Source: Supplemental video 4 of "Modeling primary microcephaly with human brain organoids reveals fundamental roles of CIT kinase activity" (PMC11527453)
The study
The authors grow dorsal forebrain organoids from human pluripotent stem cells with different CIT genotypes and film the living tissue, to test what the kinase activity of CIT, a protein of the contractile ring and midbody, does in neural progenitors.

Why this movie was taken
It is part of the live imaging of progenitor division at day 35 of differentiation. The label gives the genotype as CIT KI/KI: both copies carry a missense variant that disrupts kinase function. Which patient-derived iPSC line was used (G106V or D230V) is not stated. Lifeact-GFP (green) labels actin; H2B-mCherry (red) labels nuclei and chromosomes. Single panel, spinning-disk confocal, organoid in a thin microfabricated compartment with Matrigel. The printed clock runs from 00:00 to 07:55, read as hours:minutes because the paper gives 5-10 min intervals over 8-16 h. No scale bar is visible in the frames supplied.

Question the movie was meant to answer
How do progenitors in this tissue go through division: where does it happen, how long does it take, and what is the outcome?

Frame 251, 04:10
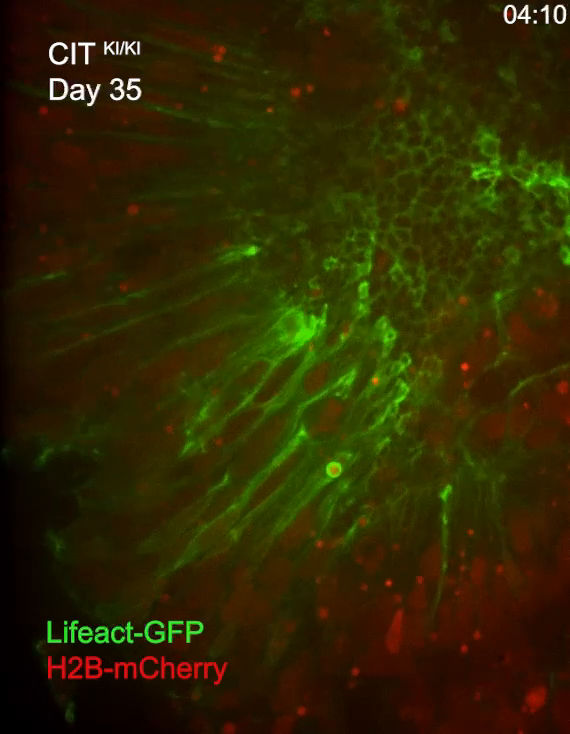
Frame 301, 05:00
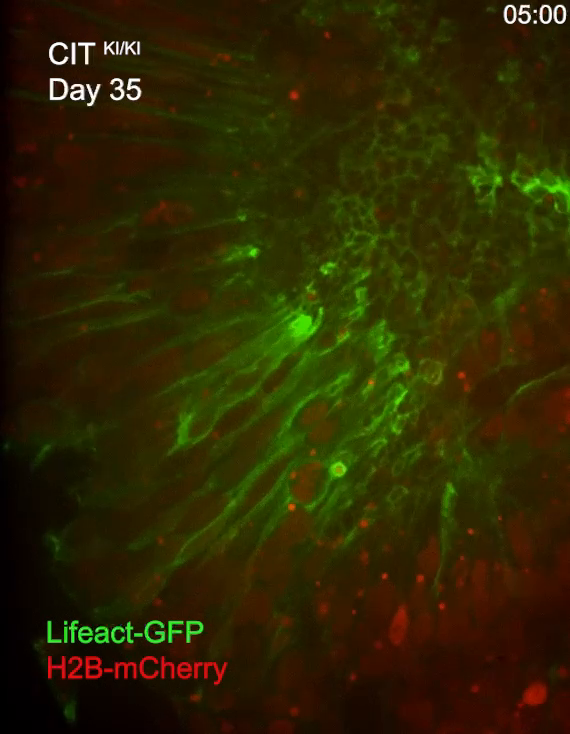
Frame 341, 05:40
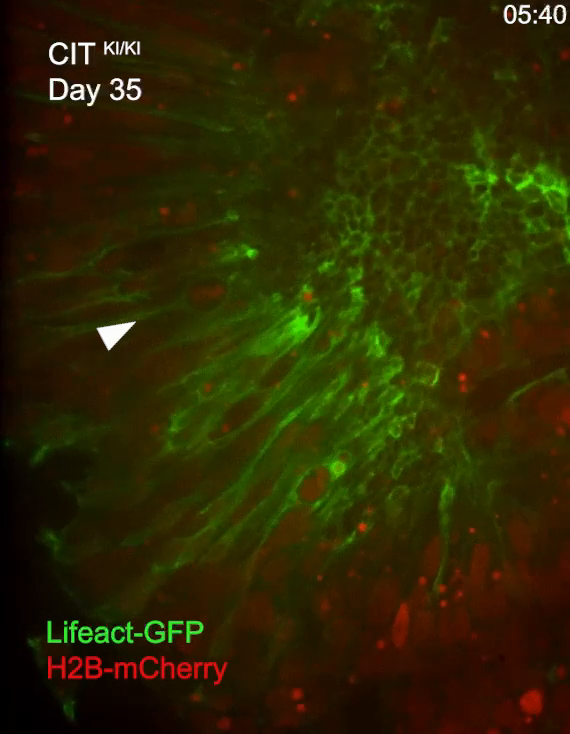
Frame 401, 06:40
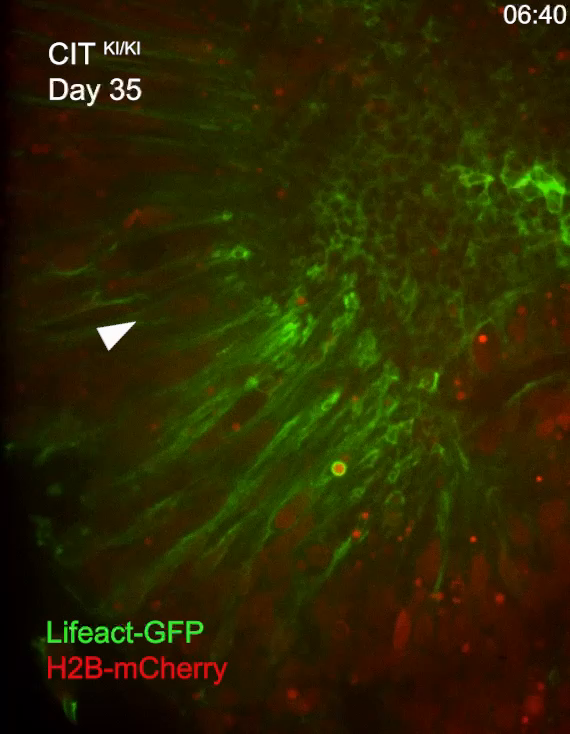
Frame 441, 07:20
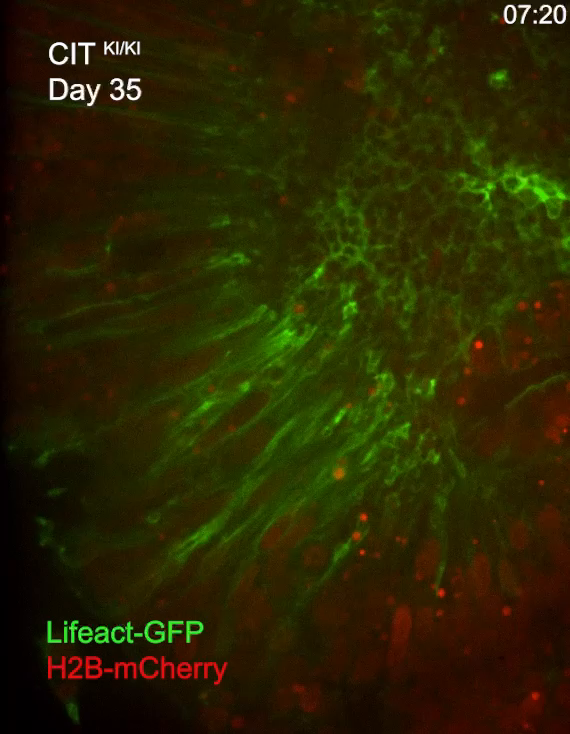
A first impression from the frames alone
A cell with two H2B masses enters mitosis and leaves it with one visible nucleus and no visible second chromosome set. From about 04:25 two interphase-like H2B-mCherry masses move apically together inside one Lifeact outline. The cell rounds by 05:00 and shows a hollow chromatin ring, then a horseshoe, at 05:25-05:30. By 05:45 it is teardrop-shaped around a single notched, softening nucleus that later lies more basally. No parallel plates or furrow were seen. CIT loss is known to cause cytokinesis failure. The inference is that a binucleate progenitor may pool its chromosomes and then exit without segregating them (slippage or restitution), which would raise ploidy a second time. A division tilted out of the plane, a lobed nucleus or two overlapping cells explain it equally well. The rounded cell is not unusually large.

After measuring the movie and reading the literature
Two-lobed progenitor divides, leaving one nucleus in view
In a brain organoid with inactive CIT kinase, one filmed progenitor with two lumps of chromatin rounds up, condenses its chromosomes and then shows only one notched nucleus, but a sister cell hidden above or below the filmed plane cannot be ruled out.

The test that would decide this cannot be run: the neighbouring z-planes, spindle-pole labels and DNA content are not available. What follows rests on 1 cell in 1 movie.

The event itself is real. In a CIT kinase-dead organoid, two H2B masses, distinct at 4:30-4:40, move apically together with no Lifeact line between them. The cell is round from 4:45. Its chromatin becomes branched, then a ring (5:20) and a U (5:25). At 5:30-5:35 a bright bar lies beside a dimmer mass. From 5:45 one notched nucleus sits in a teardrop-shaped cell that drifts basally. Paired chromosome sets were never seen here, although 3 of the 4 other mitoses followed in this movie showed them.

Whether the chromosomes were segregated is untested, and the measurements disagree. The outline loses 31-44% of its area between 5:25 and 5:35 with no change of focus around it, as if half the cell had pinched off above or below the plane. Against that, about 90% of the chromatin signal stays in view and the final nucleus has 1.6-2.2 times the signal of normal daughters. The hand-drawn ellipses also suggest that the area partly recovers by 5:45. A nucleus seen face-on would look larger, and a cell lengthening after a failed mitosis would look narrower, so neither measure decides. The ring and U do not show a tilted plate, because similar rosettes precede ordinary plates in the wild-type and FS/FS cells. A lobed single nucleus at the start is not excluded.

My ranking is inference: out-of-plane segregation, ordinary or multipolar, about 50%; exit without segregation about 25%; failed cytokinesis after oblique anaphase about 20%; two cells about 5%. Any role of CIT in this particular cell is untested.

The source paper already reports the kind of event. It counts mitotic failure in 36% of CIT KI/KI progenitors, plots outcomes and cleavage angles, and states that binucleated cells frequently undergo multipolar mitosis. Its featured KI/KI cell, a different one in this movie, also ends with one outlined nucleus. Outside it, the nearest paper I opened films binucleated human cells dividing again, multipolarly or with renewed failure (PMC5355243). The event was seen in 0 of 3 other organoid movies, with one cell followed in each. What is left as new is one undecided example, so I score it low. The original z-stack from 4:20 to 6:40 would settle it.

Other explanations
1. Exit without segregation (slippage or restitution), about 25%. For: one nucleus seen; about 0.9 of signal kept; 1.6-2.2 times normal daughters; area partly recovers. Against: fast 31-44% outline fall, though re-elongation could cause it; the rounded phase was only about 40-45 min, not a long arrest.
2. Cytokinesis failure after an oblique anaphase, about 20%. For: bar plus dimmer mass at 5:30-5:35 becoming a two-lobed nucleus in one outline; the known CIT defect. Against: no furrow or separation seen; one bent plate fits.
3. Two overlapping cells at the start, about 5%. Against: no Lifeact line and joint movement. A single lobed nucleus at the start is not excluded by any measurement and is compatible with every reading above.
4. Focus jump or splice: rejected at the key step.

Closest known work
PMC11527453 (opened; source, nearest): same genotype and defect class, including mitotic failure and binucleated cells in multipolar mitosis; differs in not describing this cell or measuring ploidy.
PMC5355243 (opened; nearest outside): live imaging of asbestos-treated human cells; binucleated cells re-enter mitosis, divide bipolarly or multipolarly, or fail cytokinesis again (32-44% of bipolar mitoses). Differs in cell type and cause.
PMC5349991 (keyword read, no matching passage): CIT-K depletion causing cytokinesis failure, by abstract.
PMC13672370 (abstract only): slippage gives deformed polyploid nuclei.
PMC11090133 (abstract only): binucleation in human hepatocyte organoids.
Left as new: only one more example, undecided in outcome.

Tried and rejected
Focus jump or splice at 5:25-5:30: rejected. Membrane between the starting masses: none seen. Sister nucleus in the vacated upper-left area: none seen, which fits a sister out of plane or none. First red segmentation merged the target with its basal neighbour and red spots, replaced by hand ellipses. Automatic outlines clipped the upper lobe after 5:40; only 5:25-5:35 used. Ring or U as evidence of a tilted plate: withdrawn, since WT and FS/FS cells show similar rosettes before normal plates. Ploidy from one displayed plane: not attempted. Not run: the same area and signal measures on a known tilted and a known failed division.

